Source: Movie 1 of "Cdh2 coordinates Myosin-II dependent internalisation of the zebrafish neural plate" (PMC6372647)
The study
The authors use live confocal imaging, mutants and drug treatment to ask how cells of the zebrafish neural plate, a tissue without a typical epithelial organisation, behave in the prospective hindbrain while the neural tube forms.

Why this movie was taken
It is the basic description of normal tissue and cell shape. One living wild-type embryo (label "wt") is seen in transverse view at hindbrain level, dorsal to the top, in a single panel. Cell membranes are labelled with CAAX-GFP, shown in greyscale. A thin non-neural enveloping layer (EVL) covers the dorsal surface of the neural plate. The arrowhead marks the midline; "ov" marks the otic vesicles, the landmark for the hindbrain. Filming runs from about 10 to 17.5 hours post fertilisation at 28.5 °C, one frame every 5 minutes; the clock gives hours and minutes from the start of the movie (00:00 to 07:50). The scale bar has no printed length (20 µm in the corresponding figure).

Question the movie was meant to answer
How do the shape of the neural tissue and the shape, orientation and position of its cells change over this period, near the midline and further to the side?

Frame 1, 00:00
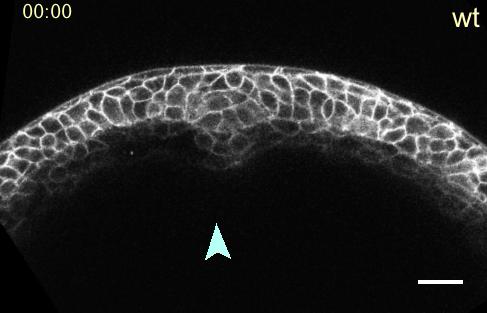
The zebrafish hindbrain is starting out as a neural plate: a broad, shallow sheet, mostly two to four cells deep, arched over the yolk. Its cells are rounded or polygonal, and few span the full depth, so there is no single columnar layer with aligned apical surfaces as in amniote neural plates. Flat EVL cells cover it as a thin skin. Beneath the midline, a small, dimmer cluster bulging toward the yolk is probably axial mesoderm, the future notochord, with thin mesoderm extending to either side; its dimness may partly reflect depth.

From other work, neural cells converge on the midline, the plate thickens and sinks into a solid keel and then a rod, and cells polarise late, with the lumen opening afterwards. Convergence involves cell movement and rearrangement, with actomyosin and cadherin adhesion transmitting force. CAAX-GFP marks every membrane, so it reports shape and contacts, not myosin or polarity.

The test is whether cells near the midline and those further lateral change shape, orientation and position differently as the tissue folds inward. At present neither region shows a groove or a consistent tilt toward the midline. Blurred outlines around the midline probably reflect membranes cut obliquely, so shapes there are less certain.

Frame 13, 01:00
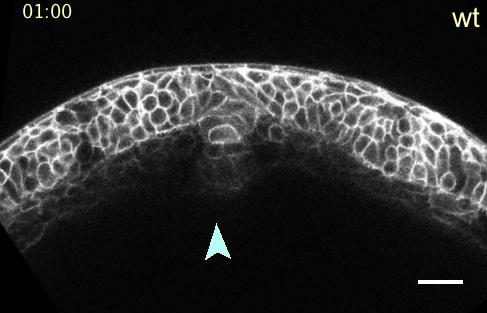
The neural plate is starting to converge and is thickening unevenly. On both sides, lateral tissue deepens from mostly two to four cells to roughly four to six in places, while the plate flanking the midline changes little in depth. Lateral cells are smaller in section, more crowded and stacked, some elongated across the sheet. This fits cells arriving from farther out and intercalating in depth; division or movement along the head–tail axis could also add profiles, and no single cell can be followed throughout.

Near the midline, narrow cells appear within the first 10–20 minutes and stay prominent, many slanting with their dorsal ends toward the midline. This is the first regional difference in orientation, perhaps reflecting active medial crawling or shape change, or passive crowding; membranes cannot distinguish these.

The midline cluster projects farther toward the yolk, beneath curved, stacked profiles whose neural or mesodermal identity is unclear. The dorsal surface remains smooth under the EVL, with no clear groove.

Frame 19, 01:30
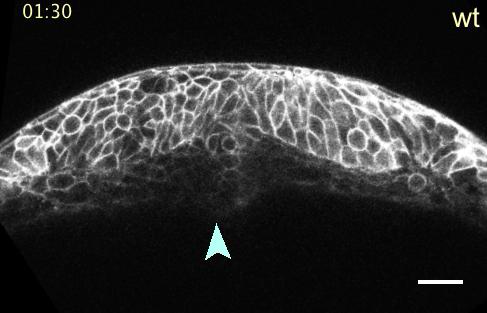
The neural plate is converging and thickening, and the deepening has now reached the tissue flanking the midline, which had lagged. On both sides the deep surface bulges farther toward the yolk while the EVL-covered surface stays smooth, so tissue is accumulating inward without an open groove.

Elongation is also spreading laterally. By 01:25–01:30, narrow cells form an oblique array beside the midline, clearest on one side, with dorsal ends tilted toward it. Farther out, many cells remain polygonal, though deep cells lengthen from about 01:15. Bright, slanted cells at both lateral edges shift medially, supporting inflow from outside. The tilt probably reflects medially directed protrusion or dorsal narrowing, though pulling or crowding by neighbours could also produce it.

A few cells at different depths are large and round, probably in mitosis, but no division can be followed. The arched profiles above the axial cluster fade by 01:25; a slight shift of section along the head–tail axis could contribute.

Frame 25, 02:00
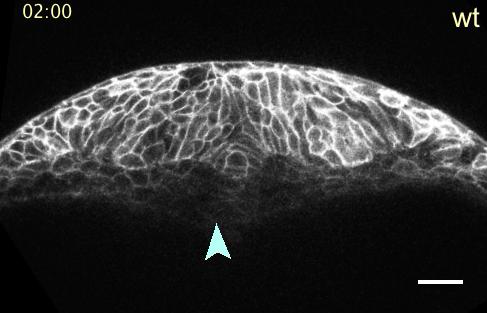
The neural plate is becoming more symmetrically organised as convergence continues: narrow, tilted cells now flank the midline on both sides, with dorsal ends aimed at a common region just under the EVL. Elongated profiles also extend farther laterally, so medial tilt is no longer confined to the midline. Many superficial lateral cells instead lie nearly parallel to the surface.

A small group of dimly labelled cells just beneath the EVL can now be followed: it moves about one scale bar toward the midline, and its deeper part starts to trail obliquely. On the clearer side the deep lateral bulge also shifts medially by roughly half a bar, and tissue beside the midline deepens. This shows inward transport rather than local thickening alone, probably through crawling or rearrangement, although pulling by medial neighbours could also orient cells. Dorsal convergence without an open groove is consistent with narrowing of cell ends, but does not show constriction.

In the lateral plate, a large round cell at 01:30 is replaced by two small ones at 01:35, probably a division. Arched profiles reappear around the axial cluster by 01:55–02:00, so their earlier fading probably reflected a shift in section.

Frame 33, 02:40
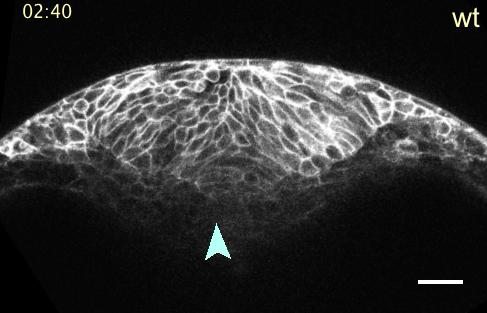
The neural plate is changing from a broad sheet into a compact, keel-like wedge as lateral tissue moves inward. On the clearer side, the bright group of narrow cells at its outer edge shifts medially by roughly two-thirds of a scale bar and also dorsally. The deep border there becomes a steep slope, leaving a thin superficial cell layer outside, probably prospective epidermis or neural crest, with loose, probably mesodermal tissue beneath.

Cells on this side also reorient: many that stood nearly upright now slant at about 45°, forming a long fan aimed at the subsurface midline. The opposite side tilts similarly, but with shorter profiles. There, the dimly labelled superficial group reaches the midline by about 02:30 as a slanted streak, its dorsal tip at the point of the fan and its deeper part still lateral. Superficial cells are therefore delivered to the midline, perhaps by crawling plus dorsal narrowing, though traction from the midline would look similar.

The midline base sinks toward the yolk, with broader arched profiles below it, while the EVL-covered surface stays smooth. The tissue is therefore internalising without an open groove. Scattered rounded cells may be mitotic, but no division is resolved.

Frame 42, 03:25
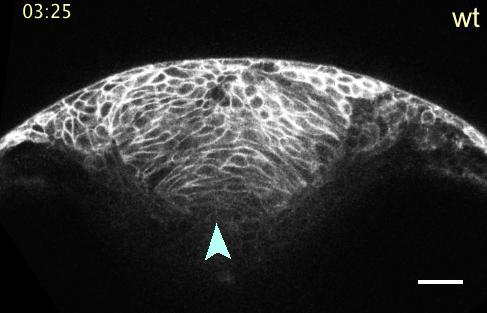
The neural plate is now closing into a keel. At its widest it narrows by roughly one scale bar while its base sinks by about half, so tissue is being transferred from width into depth beneath a smooth, ungrooved EVL.

The dimly labelled cells at the midline show how superficial cells go inside. Between about 02:55 and 03:25 they take a bottle-like form: a thin dorsal neck stays at the subsurface midline while the bodies settle deeper beneath it. This fits shrinkage of the dorsal end during internalisation; in other work, midline cells here shrink their superficial surfaces as they internalise (PMC12509490). Membrane label shows the shape, not the contraction.

The fan rotates as it compacts: many lateral cells that slanted at about 45° now lie flatter, facing the midline along much of its depth. The upright midline array, still clear around 02:55, gives way dorsally to shorter, rounder profiles. The basal arches sharpen from about 03:00 and grade into the lateral fan, so many are probably deep neural cells. Whether any cross the midline is unresolved.

Superficial, probably epidermal or crest cells follow medially over the keel's shoulder. Beside the dorsal midline, one large round cell at 03:20 is replaced by two small neighbours at 03:25, probably a division.

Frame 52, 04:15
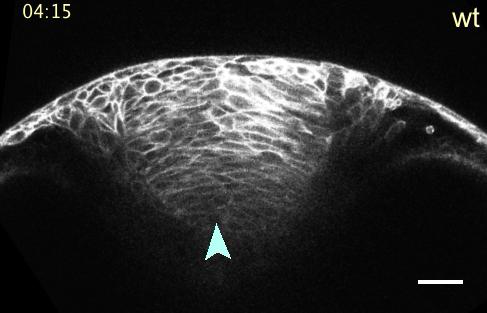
The neural plate has become a compact keel, and its cells now lie mostly crosswise, stacked from dorsal to basal along the midline. Over this interval the keel narrows by roughly two-thirds of a scale bar, its flanks steepen and its base sinks slightly. The basal arches flatten into the same stack, supporting the idea that many are deep neural cells.

Dorsally, rounded profiles beside the midline give way to a small fan of narrow cells pointing toward the EVL, clearest at 03:50. By 04:05–04:15 crosswise cells have replaced it, so the midline cells were probably displaced or intercalated, though they may have left the section. Left and right cells meet along a jagged line, suggesting interdigitation; membranes alone cannot show whether any cross.

The keel's lateral edge sharpens against dimmer neighbouring tissue, probably as outer cell ends align, while superficial cells cover its shoulders. Scattered large round cells, including deep ones at 03:50, are probably mitotic.

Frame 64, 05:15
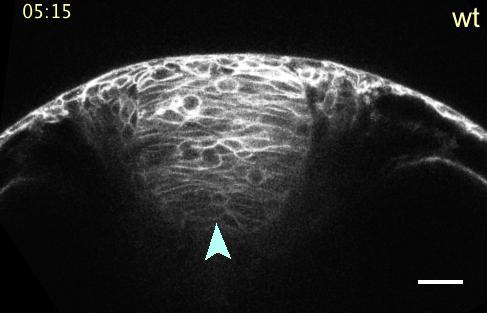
The keel is compacting toward a rod: it narrows by roughly three-quarters of a scale bar, its base sinks slightly and its flanks become nearly vertical. Its cells are now thinner, flatter-lying and more evenly stacked, and the jagged left–right meeting line fades from about 04:35. Many profiles seem continuous across the midline, which fits deeper interdigitation of the two sides, although overlapping cells could look the same.

Divisions are now resolved. At 04:20–04:30 large round cells about a scale bar from the midline, on both sides, are replaced within one frame by pairs of small round cells. At 05:05 a round cell lies on the midline, elongated crosswise, and at 05:10 two small cells sit in its place, one on each side of the midline. This is the geometry of the midline-crossing divisions known from other work, which place sisters on opposite sides (PMC3623869); neither daughter can be followed further. At 05:15 other round cells lie up to about three-quarters of a bar out, so rounding is not confined to the midline.

A dark gap sharpens along one flank, so the keel is probably separating from its neighbours. Beside both shoulders, upright cells may be otic placode or neural crest precursors, while superficial cells form a flatter cover over the keel.

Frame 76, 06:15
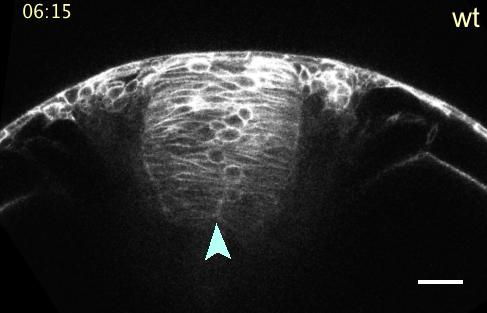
The keel is becoming a neural rod, and its left and right halves are beginning to separate along a definable midline. It narrows by only about half a scale bar and its base no longer sinks clearly, so convergence is slowing while internal order increases. Thin, crosswise cells fill both halves, and their outer ends form smooth, nearly vertical flanks, probably aligned basal surfaces.

A very faint midline seam is suspected deep in the rod from about 05:45; by 06:05–06:15 it is a short, sharp line in roughly the basal fifth. More dorsally, many profiles still overlap. In other work, rings of Pard3 and ZO-1 are assembled first in ventral midline cells and then progressively dorsally, before the lumen opens (PMC7774892). CAAX-GFP shows only the interface, and no lumen is visible.

Divisions continue away from the midline: round cells at 05:15, 05:30 and 05:45, each roughly 0.6–0.9 bar out, are replaced five minutes later by paired small cells. A round cell still lies a full bar out at 06:05, but at 06:10–06:15 several stack close to the midline. Rounding therefore moves inward as the seam sharpens; daughter crossing is not resolved here. Beside the shoulders, upright profiles give way to clusters of rounder cells, possibly crest or otic precursors.

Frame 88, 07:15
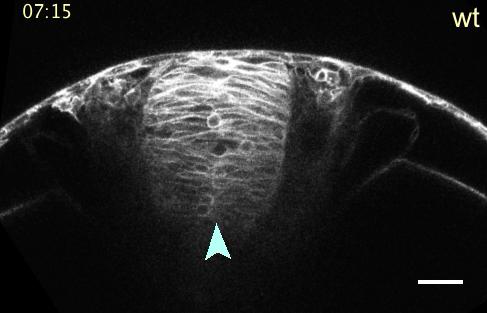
The neural rod is refining its internal order more than changing its form: it narrows by only about 0.3 scale bar, and its base does not clearly sink. The midline seam persists at the base throughout and from about 06:50 extends upward, so that by 07:15 it runs, slightly broken, through roughly the deepest third. Dorsally, thin cells still arch across the midline without a clear partition, so left–right separation has so far advanced from deep to more superficial levels. No lumen has opened.

Round, probably mitotic cells now lie mostly within about half a scale bar of the midline. One beside it at 06:15 is replaced at 06:20 by two small cells stacked obliquely, mainly on one side of the midline, so not every division near the midline sets its daughters directly across it. Round cells are common until 06:50, nearly absent at 07:00–07:05 and present again at 07:10–07:15. With so few cells in one section, this does not establish that divisions are subsiding.

On one side, the shoulder cells, possibly crest, become separated from the rod by a dark space from about 06:45, while the rod's flank there stays smooth. Streaked upright tissue farther out may be otic placode; the rounded outline beyond it remains unidentified.

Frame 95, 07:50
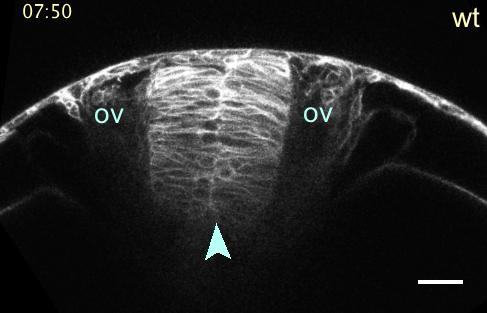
The neural rod is resolving into two facing epithelial halves while it goes on narrowing slowly, by about 0.2 scale bar in 35 minutes, with no clear change in depth. By 07:25–07:30 a second stretch of midline seam is visible in the dorsal third, while profiles at middle depth still lie across the midline. By 07:45–07:50 the deep and dorsal stretches join into a slightly jagged line through almost the full depth. Separation therefore began deep, but its last gap closes at mid-depth, perhaps because dividing or rounded cells interrupt the line there. Cells that arched across now mostly end at the seam, each thin profile apparently reaching from midline to flank. Probably apical junctions are aligning along this line, but membranes cannot show polarity, and no lumen is open.

Rounded profiles lie beside the seam from about 07:40, so midline divisions are probably still occurring. A dark, elongated profile just to one side of the midline persists from about 07:25, and another rounds up opposite it by 07:45; they are probably separate cells rather than daughters of one crossing division.

The ov labels place otic tissue in the dim region beside the rod, so that region is not simply a gap; the streaked membranes farther out may be its lateral wall.

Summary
The zebrafish hindbrain forms by internalising a multilayered sheet as a solid mass, without opening a groove. At 00:00 mostly rounded or polygonal cells lie two to four deep beneath the EVL. By 01:00 lateral tissue thickens and narrow, slanted cells appear near the midline. By 02:00 dorsally converging fans flank the midline. From 02:40 to 03:25 lateral tissue follows inward, the base sinks and the plate becomes a keel. Width is thereby traded for depth.

Cells then turn crosswise, interleave or overlap at the midline by about 05:15, and form a rod with smooth flanks by 06:15. Narrowing slows but continues to the end. A midline seam, firm at the base from about 06:05, fills the deepest third by 07:15; a dorsal stretch follows by 07:25–07:30, and the two join by 07:50, leaving facing halves of elongated cells. No lumen opens.

Medial crawling, dorsal cell narrowing and cadherin-transmitted traction could together drive this, but CAAX-GFP shows only shapes and contacts. The study's companion movies support the last two: myosin-GFP is enriched at the dorsal surface near the midline during internalisation, and in cdh2 mutants lateral tissue stays superficial, giving a T shape. Other work reports medially directed actin-rich protrusions on the plate surface (PMC12509490).

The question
The movie answers the tissue-level question clearly and the cell-level question partly. The neural tissue changes from a broad, shallow sheet (00:00) to a wedge (02:40–03:25) and then a deep, narrow rod (06:15–07:50). Near the midline, cells narrow and tilt dorsally toward it from about 01:00, forming a clear two-sided fan by 02:00. Laterally, cells first stack and crowd, then elongate and slant at about 45° by 02:40, and lie flatter by 03:25 as they approach the midline. Later, both populations lie crosswise (04:15–07:50). Medial reorientation therefore precedes lateral reorientation. One dimly labelled superficial group shows the path: it moves more than a scale bar to the midline (01:30–02:30), then becomes bottle-shaped, with a thin dorsal neck and deeper bodies (02:55–03:25). Whether the earliest midline cells internalise first remains uncertain, because other cells were not tracked.

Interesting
1. The midline seam appears first at the base, but the dorsal third gains its own stretch (07:25–07:30) before mid-depth is joined (07:45–07:50). A deep start agrees with the ventral-to-dorsal assembly of Pard3 and ZO-1 rings (PMC7774892); the late middle gap may reflect rounded cells there. Confidence is high for the deep start and moderate for the gap. Live Pard3 or ZO-1 reporters with membrane label, imaged as volumes, would test this.

2. Division position changes. Resolved divisions lie 0.6–1 scale bar from the midline at 04:25–05:50, apart from one on the midline at 05:05–05:10 whose small daughters lie one on each side. From about 06:10 round cells lie mostly within half a bar. Mitosis may become confined to the emerging apical midline. Confidence is moderate, from few cells in one section. Histone labelling and tracking would test this and show whether daughters settle on opposite sides.

3. Deep arched profiles cross the midline region by 03:25, before the crosswise stack forms, then flatten. They may be neural cells bridging the two sides early, or overlapping neighbours. Confidence is low to moderate. Mosaic labelling of one side, with a notochord or floor-plate marker, would distinguish these.

